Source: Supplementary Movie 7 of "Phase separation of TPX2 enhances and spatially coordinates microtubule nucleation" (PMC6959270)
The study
The authors use purified proteins and cytosol from Xenopus laevis eggs, arrested in meiosis II, to ask how TPX2 acts with tubulin in branching microtubule nucleation, in which new microtubules start along existing ones.

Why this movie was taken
It tests two chimeras in which TPX2's N-terminal residues 1–480 are replaced, leaving its C-terminal part (480–716). Top row: IDR_NoTB-CT-TPX2, carrying the disordered region of FUS, not expected to bind tubulin. Bottom row: NoIDR_TB-CT-TPX2, carrying the structured, tubulin-binding TOG domains 1 and 2 of XMAP215. Columns, left to right: 250, 500 and 1000 nM chimera. Red is Cy5-tubulin (microtubules); green is mCherry-EB1 (growing plus ends). Vanadate was added to inhibit motors. The cytosol was probably depleted of its own TPX2 and given RanQ69L, but this is not stated for this movie. TIRF microscopy at 18 °C; such movies were taken at 2 or 4 s per frame for about 30 min. No clock or scale bar is printed.

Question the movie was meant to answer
How do the number and arrangement of microtubules over time depend on the chimera and its concentration?

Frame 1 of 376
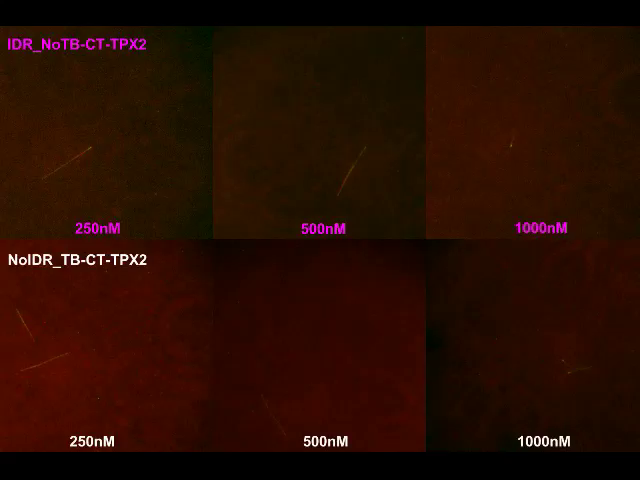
Egg cytosol arrested in meiosis II holds abundant soluble tubulin but starts few microtubules by itself. In branching nucleation, known from other work, TPX2 lands on an existing microtubule and, with augmin, brings in γ-tubulin ring complexes that template daughters with the mother's polarity and at very shallow angles (median 0°, standard deviation 9°; PMC6519983). Each daughter can become a mother, so numbers can climb autocatalytically into a fan. TPX2's C-terminal part is essential for this, while its N-terminal part promotes condensation with tubulin and makes branching more efficient. The chimeras separate two properties of that N-terminal part: FUS supplies disorder without expected tubulin binding, whereas XMAP215's TOG domains bind tubulin without disorder. If recruiting tubulin is what matters, the TOG chimera should branch better, and more so with dose.

At the start, every reaction is still sparse. Cy5-tubulin marks only one or two microtubules per field, mostly single and straight, over a haze that is probably largely unpolymerised tubulin. These filaments are potential mothers. At 1000 nM, the FUS chimera field has only a very short filament with one EB1-marked end. The TOG chimera field already holds a small fork, two bright-tipped arms leaving one shared stem, as expected of a mother with one daughter, although a single frame cannot show which came first. No dose dependence can be read yet.

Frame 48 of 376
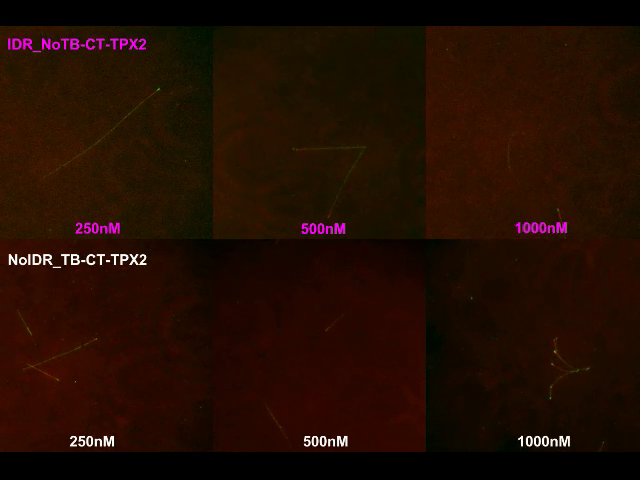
The TOG chimera at 1000 nM is branching. Its initial fork has grown to about five EB1 spots on curved, splaying arms, and some new spots sit behind the outer tips, as expected if daughters start on existing lattice. Each new lattice offers more sites for the chimera, augmin and γ-tubulin complexes, so feedback may be starting. The TOG domains need not be the cause: in a companion movie, the C-terminal fragment alone makes a similar curved fan at 1000 nM by the same frame number.

Elsewhere, elongation dominates. The FUS chimera's 250 nM microtubule more than doubles in length behind one EB1 tip without a visible daughter, so polymerisation is not what limits this reaction. At 1000 nM, its short filament grows for about 20 frames into a faint arc and then stops. At 500 nM, a second microtubule starts at one end of the first and grows away steeply, as either a branch or a chance neighbour. The TOG chimera at 250 nM gains one similarly ambiguous microtubule, crossing near its mother's older end. New filaments at TOG 500 nM and at the edge of the FUS 1000 nM field lie apart from existing ones, suggesting independent nucleation or landing. With so few microtubules, a dose trend remains tentative.

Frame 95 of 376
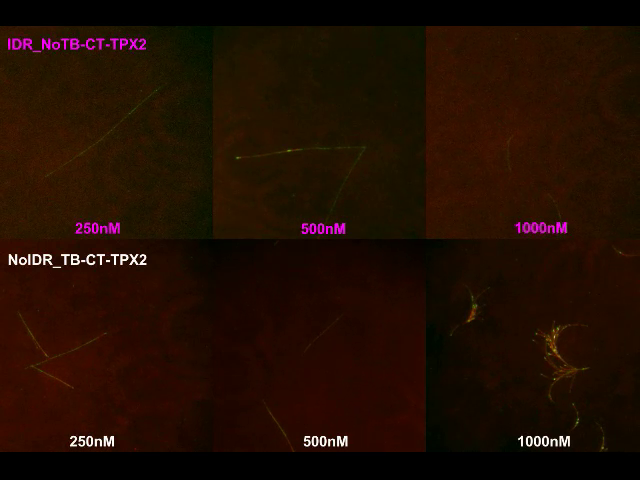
In the TOG chimera at 1000 nM, branching has become self-amplifying. EB1-marked ends rise from about 10 to about 35 in the field, crowded along the curved arms, as expected if daughters become mothers. A second microtubule replays the sequence: it appears alone, gains an EB1 spot partway along its lattice, then bears several splaying tips. That order supports nucleation from an existing lattice over chance gathering of free filaments.

Lower doses make isolated daughters without fans. At TOG 250 nM, one filament's end becomes a narrow fork, two tips side by side where there was one. At FUS 500 nM, EB1 spots start twice from the same point on the lattice (near frames 70 and 88) and run in the mother's direction, leaving brighter lattice behind, which fits shallow daughters overlapping the mother. TOG 500 nM only lengthens. The response to dose still looks steep, perhaps because several molecules must gather on one lattice.

The FUS chimera still makes no fan. Its 250 nM microtubule loses its bright EB1 tip and its end fades gradually, so it has either stopped or left the TIRF plane. At 1000 nM, a short EB1-tipped filament grows off the upper part of the faint arc from about frame 72 and is gone by frame 95, possibly a daughter that did not survive.

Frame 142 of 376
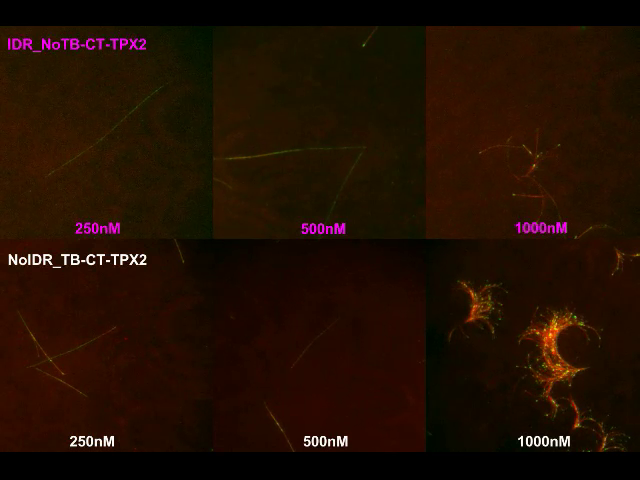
At 1000 nM, the FUS chimera has begun to branch. Near frame 111, a long curved microtubule appears beside the faint arc within one or two frames, too fast for growth, so it probably settled onto the glass from solution. Its EB1 end then crosses the arc, a contact rather than a branch. Within a few more frames, new EB1 spots start along this newcomer and several tips splay from its older end. C-terminal TPX2 at high dose therefore seems able to start branching without the expected N-terminal tubulin binding. Its long delay may partly reflect how few suitable mothers the field held until this one arrived.

The TOG chimera at 1000 nM keeps amplifying, with about three times more EB1-marked ends than one interval earlier. Cy5-tubulin builds up in dense cores while EB1 tips crowd the outward edges, as expected if daughters inherit polarity, and the smaller clusters are fanning too.

Lower doses still mainly elongate. At TOG 250 nM, the longer arm of the narrow fork grows straight across its neighbour, so that contact is a crossing; near frame 110 another EB1 spot starts on the forked filament itself. At FUS 500 nM, the second EB1 spot has advanced in the mother's direction, leaving a brighter overlap, which supports a shallow daughter.

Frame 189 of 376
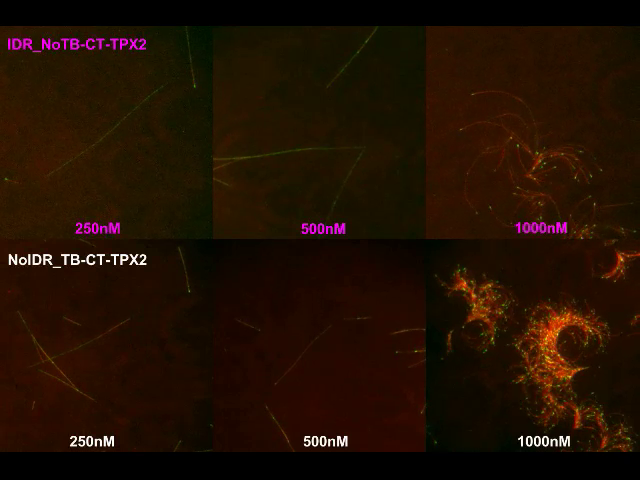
At 1000 nM, the FUS chimera now sustains branching. The few splaying tips of its first fan have become many, ending long curved arms, and a microtubule at the field's lower edge has produced a second fan. Once a productive site exists, the feedback seems to work, so initiation is probably the rarer step. The fan remains open, with long arms and few daughters per length of lattice.

The TOG chimera at 1000 nM spreads as it multiplies. EB1-marked ends nearly double (about 115 to 215), the area covered by microtubules nearly doubles too, and Cy5-tubulin per covered area changes little. EB1 spots are now scattered through the arcs as well as along their edges, showing plus ends growing within the network, and the main fan merges with its lower neighbours. Growth outward from the edges together with nucleation on existing lattice would explain this.

At 250 and 500 nM, both chimeras mostly gain separate filaments that start alone or grow in from outside the field. At FUS 500 nM, a filament now diverges narrowly from the mother, strengthening the case for a shallow daughter, yet no fan follows. The TOG 250 nM fork keeps both arms and likewise makes no fan.

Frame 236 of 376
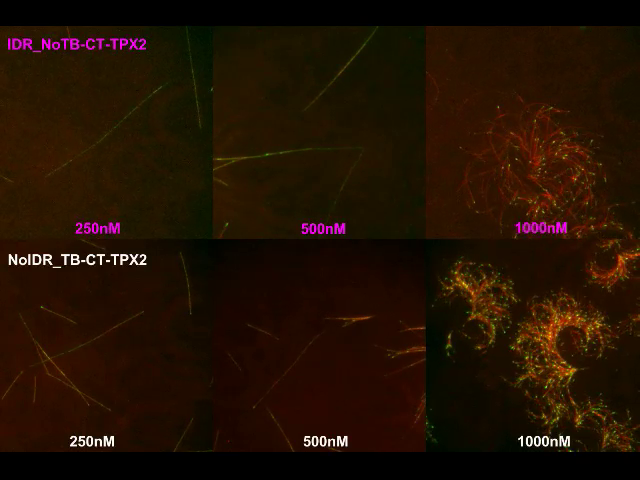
At 1000 nM, the FUS chimera's delayed feedback is catching up. Its open fan fills into a round whorl as EB1-marked plus ends multiply within it (about 35 to 90 in the field), while its outer reach changes less. The few daughters per length of lattice seen earlier were therefore a stage, supporting slow initiation as the chimera's main handicap. Its microtubules still look longer and less crowded than those of the TOG chimera.

The TOG networks at 1000 nM slow down but still gain. Covered area grows by about a quarter and EB1-marked ends rise from about 215 to 295, while their Cy5-tubulin cores dim. Total Cy5 signal stays nearly level, so lattice is probably shifting from the cores toward the edges, with growth and loss nearer balance; bleaching could add to the dimming.

At TOG 500 nM, a lone filament lengthens and gains a narrowly diverging companion, while several filaments splay near the field's edge. This probably marks late branching, so the lower doses may delay initiation rather than forbid it. At FUS 500 nM, further EB1 spots start on the mother and run in its direction. At FUS 250 nM, an EB1 spot starts near frame 216 slightly behind the faded end and moves toward it, either a daughter or renewed growth of the mother. No fan forms in either.

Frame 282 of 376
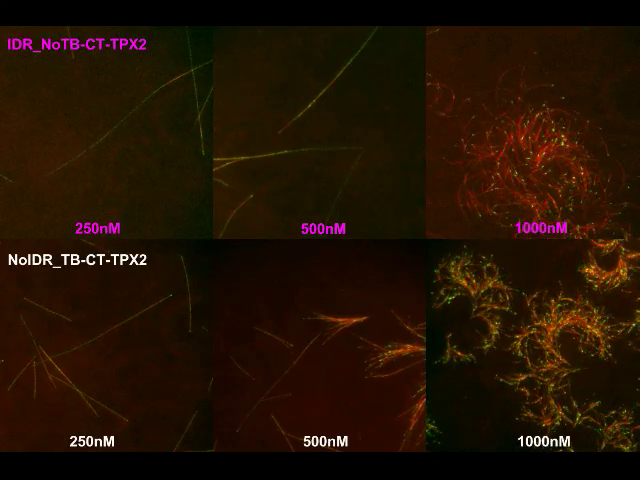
TOG 500 nM now clearly branches, supporting the idea that a lower dose delays initiation rather than forbidding it. The lone filament and its narrow companion become a small fan, with several microtubules splaying from a shared end. The edge group thickens and sends EB1-marked tips farther into the field, as expected if daughters inherit polarity and become mothers. A sparse filament beside the fan also ends in a narrow fork. Steep dose dependence probably reflects waiting time for enough chimera to gather on one lattice.

The FUS chimera at lower doses branches without fanning. At 500 nM, EB1 spots that started on the mother have run along it and left brighter lattice, so daughters are probably hidden in a bundle. At 250 nM, the EB1 spot that began behind the faded end does the same, favouring a daughter. The mother's far stretch, which crosses a neighbour, comes into view within about three frames, too fast for growth; it had probably lain above the TIRF plane, and the contact is not a branch.

The FUS 1000 nM whorl thickens and sends long arcs outward. TOG 1000 nM networks spread slowly and loosen, opening gaps between arms while EB1 still marks many growing ends. This suggests turnover, with local loss offsetting growth; tubulin depletion remains possible but unmeasured.

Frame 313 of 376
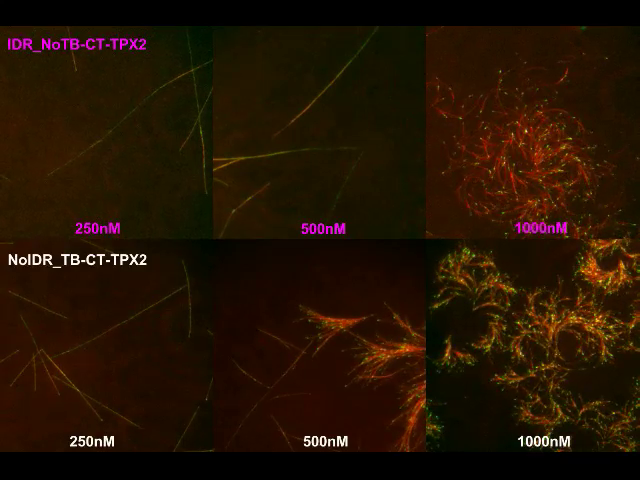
TOG 500 nM has entered the self-amplifying phase that the 1000 nM reaction reached much earlier. Its small fan thickens from a few splaying microtubules into a dense brush, with EB1-marked plus ends crowding the side away from the shared end; in the whole field they rise from about 55 to 95. The edge group also fills and advances, as expected if daughters inherit polarity and become mothers. This late rise suggests that the cytosol has not simply aged.

TOG 1000 nM is gaining again rather than resting at a plateau. Covered area and EB1-marked ends both increase (about 315 to 375 ends), Cy5-tubulin in the networks stops dimming, and a small isolated cluster fills in. Free tubulin is therefore probably not exhausted.

The FUS 1000 nM whorl still gains plus ends (about 135 to 165) but widens only modestly; some outer arcs fade as others grow, so loss may be closer to balancing growth.

At 250 nM, both chimeras show branching without fans. On the long FUS filament from about frame 300, and on the long TOG filament from about frame 292, an EB1 spot starts on the lattice and runs in the mother's direction, leaving it brighter. The long TOG filament also grows to meet its neighbour, a contact made by elongation. FUS 500 nM lengthens without a fan.

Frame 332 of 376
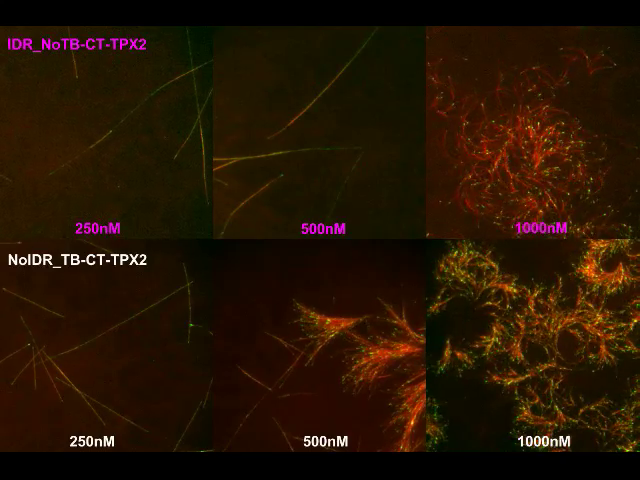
At TOG 500 nM, branching keeps adding microtubules faster than the network spreads. EB1-marked ends rise by about 40% (95 to 130), while the small fan's front advances by only about a tenth of its length, so gaps between arms close and Cy5-tubulin thickens along the shared stems. Daughters are probably starting mainly on lattice already laid down. Nearby sparse filaments carry narrow forks at most, so branching remains concentrated where mothers are already dense.

TOG 250 nM shows mostly encounters: a filament from outside the field brings its EB1 tip to the near-vertical microtubule, another reaches the splayed group, and the long filament that met its neighbour now passes it. These filaments grew toward their contacts, so they are not daughters of what they touch. The EB1 spot on the long filament's own lattice keeps advancing and is a better candidate for a daughter.

TOG 1000 nM continues to gain area, Cy5-tubulin and EB1 tips. At FUS 1000 nM, the whorl's outer arcs rearrange while it gains plus ends, and new curved microtubules appear beyond it, including a small splayed cluster on its own. At FUS 250 nM, the EB1 spot that started midway along the long filament moves on with brighter lattice behind it; FUS 500 nM lengthens. Neither forms a fan.

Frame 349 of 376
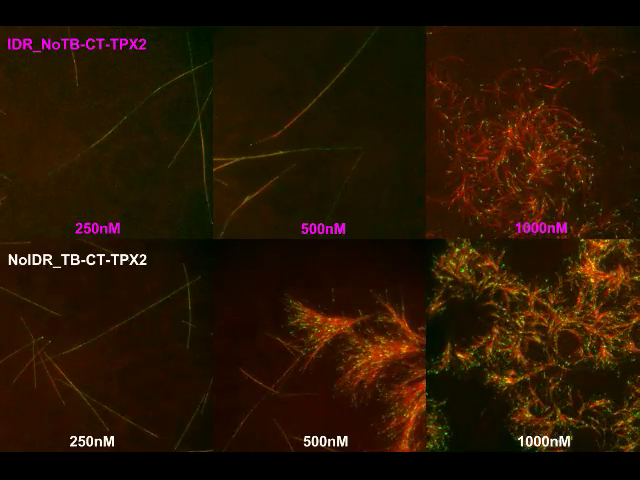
At TOG 500 nM, plus ends are multiplying within the fans faster than the fans spread. EB1 spots now stud the small fan and edge groups almost throughout (about 130 to 175 in the field), while their fronts advance only a little and the gap between them narrows. New daughters are probably starting along lattice of many ages, though some interior spots may be older plus ends still growing outward. The sparse neighbouring filaments bear narrow forks but no fan.

At FUS 1000 nM, the whorl's outer arcs thin on one side, but the small splayed cluster beyond it gains arms. Branching there probably continues while older lattice is lost. TOG 1000 nM keeps gaining: covered area and EB1 tips rise by several per cent or more, gaps fill, and a small isolated cluster gains splayed tips.

At TOG 250 nM, the incoming EB1 tip has passed the near-vertical microtubule, confirming a crossing. At FUS 250 nM, the daughter-like EB1 spot advances and another starts near the site used around frame 216, suggesting that one place on a lattice can nucleate more than once. At FUS 500 nM, a bright EB1 spot appears partway along a filament near the field's edge, possibly a new daughter. Single daughters thus form at low dose, but they do not yet amplify.

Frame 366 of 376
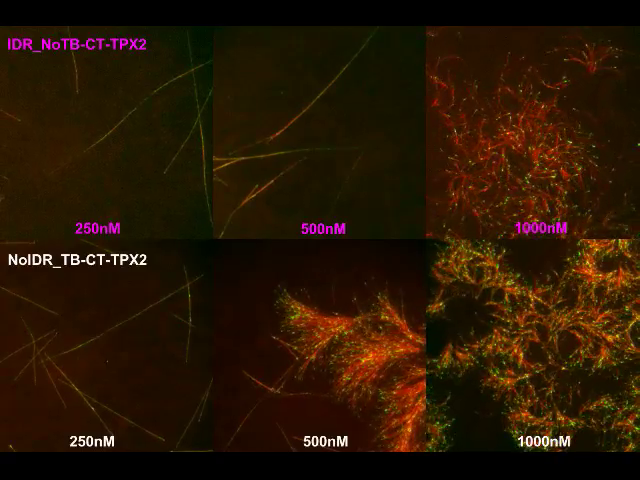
FUS 500 nM now shows a resolved branch: from the EB1 spot that appeared partway along a filament near the field's edge, a short daughter grows out at a narrow angle, leaving a bright shared base. No fan follows yet.

At FUS 1000 nM, growth and loss in the main whorl look nearly balanced. Its Cy5-covered area hardly changes and its EB1-marked ends do not fall, yet long outer arcs give way to shorter segments, so there are more growing ends per length of lattice. This fits turnover into shorter microtubules better than a general arrest of polymerisation. The small cluster beyond the whorl becomes a clearer fan with more splayed arms.

TOG 500 nM is still in net gain: its small fan and edge groups thicken into a nearly continuous network while their fronts creep outward. A sparse neighbouring filament brightens along part of its length and shows a short side filament, probably an early branch. TOG 1000 nM also still extends and adds EB1 tips.

At 250 nM, some filaments of both chimeras lengthen without fans, and the daughter-like EB1 spots on their long filaments keep advancing. The FUS filament's faint older end dims, but video compression changed at that moment, so no depolymerisation can be read from it.

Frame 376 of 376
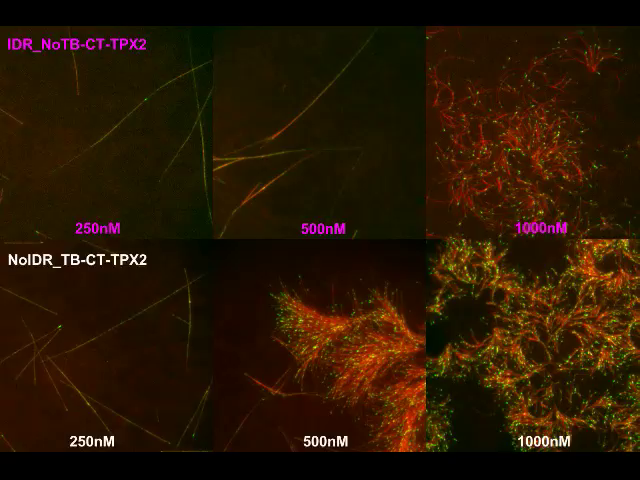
At 1000 nM, FUS chimera polymer holds about steady. The main whorl looks more broken into separate Cy5-tubulin segments, but its covered area is unchanged and many EB1-marked plus ends remain, so its microtubules are probably shorter rather than fewer. The small fan beyond it persists. TOG 1000 nM still inches outward, and TOG 500 nM adds EB1-marked ends and area.

At FUS 500 nM, the narrow daughter and its mother persist as a fork. At FUS 250 nM, the daughter-like EB1 spot continues along the long filament. TOG 250 nM shows slight elongation.

Overall, both chimeras show probable single daughters even at low dose. Dose and chimera change how soon branching becomes self-amplifying: early for TOG at 1000 nM, late at 500 nM, and for FUS only at 1000 nM after a long delay. This ranks TOG above FUS, but it does not show that the TOG domains help. In a companion movie, the C-terminal fragment alone fans as early at 1000 nM and apparently earlier at 500 nM, so tubulin binding without disorder may add little, and the FUS segment may even hinder. Single fields and possibly different cytosol preparations keep this tentative.

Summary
In branching nucleation, C-terminal TPX2 helps γ-tubulin complexes start daughters on existing microtubules, and the daughters then become mothers. Every reaction began with only a few filaments. Times assume 4 s per frame and would halve at 2 s.

The TOG chimera at 1000 nM was already a small fork at the first frame and a spreading set of arms by frame 48 (about 3 min). It had dense, curved fans by frame 142 (9 min), slowed between about frames 200 and 280, then gained area, Cy5-tubulin and EB1 tips again to the end. At 500 nM it mainly elongated until about frame 236 (16 min). A small fan was clear by frame 282 (19 min), and a dense network was still growing at frame 376 (25 min). At 250 nM, filaments lengthened and crossed, and one formed a narrow fork by frame 95.

The FUS chimera at 1000 nM started fanning near frame 115 (8 min), soon after a long microtubule settled into the field. It built a whorl by frame 236, which later held its area as shorter segments with many EB1 tips. At 500 nM, EB1 spots repeatedly started on the lattice and ran along it, and a narrow branch was resolved after frame 350. At 250 nM, similar EB1 spots appeared after about frame 216. Neither lower dose made a fan.

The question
The movie answers this partly. Microtubule number and fan formation rise steeply with dose, and the TOG chimera needs less protein and less time than the FUS chimera. At 1000 nM, frame 142 shows about 115 EB1-marked ends for TOG and about 10 for FUS. At 500 nM, frames 282 to 376 show TOG fans filling in while FUS filaments stay sparse. At 250 nM, both show probable single daughters without fans. At 1000 nM, TOG fans are compact, whereas the FUS whorl is looser.

This does not establish that tubulin binding helps. A companion movie (Supplementary Movie 6) shows the C-terminal fragment alone fanning at 1000 nM by frame 48 and at 500 nM by about frame 189, at least as early as the TOG chimera. In Supplementary Movie 5, full-length TPX2 makes fans at 100 to 250 nM. The TOG chimera therefore seems not to restore full-length efficiency, and the FUS segment may slow the C-terminal part. Disorder and tubulin binding may be needed together, as suggested by work in which the mostly disordered N-terminal half drives co-condensation with tubulin (PMC10284871). Each condition is one field, rare starting events and landing mothers matter, the companion movies may differ in cytosol or frame interval, and chimera binding is not visible.

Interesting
1. Both chimeras form curved arms at 1000 nM, but microtubules are straighter at lower doses, even in the dense TOG 500 nM network. The C-terminal fragment alone shows the same contrast in Supplementary Movie 6, so the curvature probably follows the dose of the C-terminal part rather than the N-terminal replacement. It may bend or anchor lattices, or residual motors may act. The difference is clear; its cause is uncertain. Test: vary surface passivation and motor inhibition, and measure curvature with labelled chimera.

2. In the FUS whorl, visible lattice per EB1-marked end falls by roughly 40% between frames 251 and 376, while covered area stops growing only near the end. Shorter microtubules, from turnover, severing or detachment, would explain this. Crowding limits the measurement, so I am moderately sure of the shortening and not of the mechanism. Test: track single filaments, measure catastrophe, and deplete katanin.

3. At low dose, EB1 spots start on existing lattice and run in the mother's direction, sometimes repeatedly from one site, yet no fan follows. Daughters at nearly 0° are expected in this system (PMC6519983), so branching may be common but fail to amplify, perhaps because a site must gather enough chimera or because daughters stay bundled. At TOG 500 nM, dense fans likewise thicken beside sparsely forked filaments. I am fairly confident of the EB1 starts and less so of the cause. Test: label the chimera and γ-tubulin, and relate their amount per lattice length to each EB1 start across many fields.

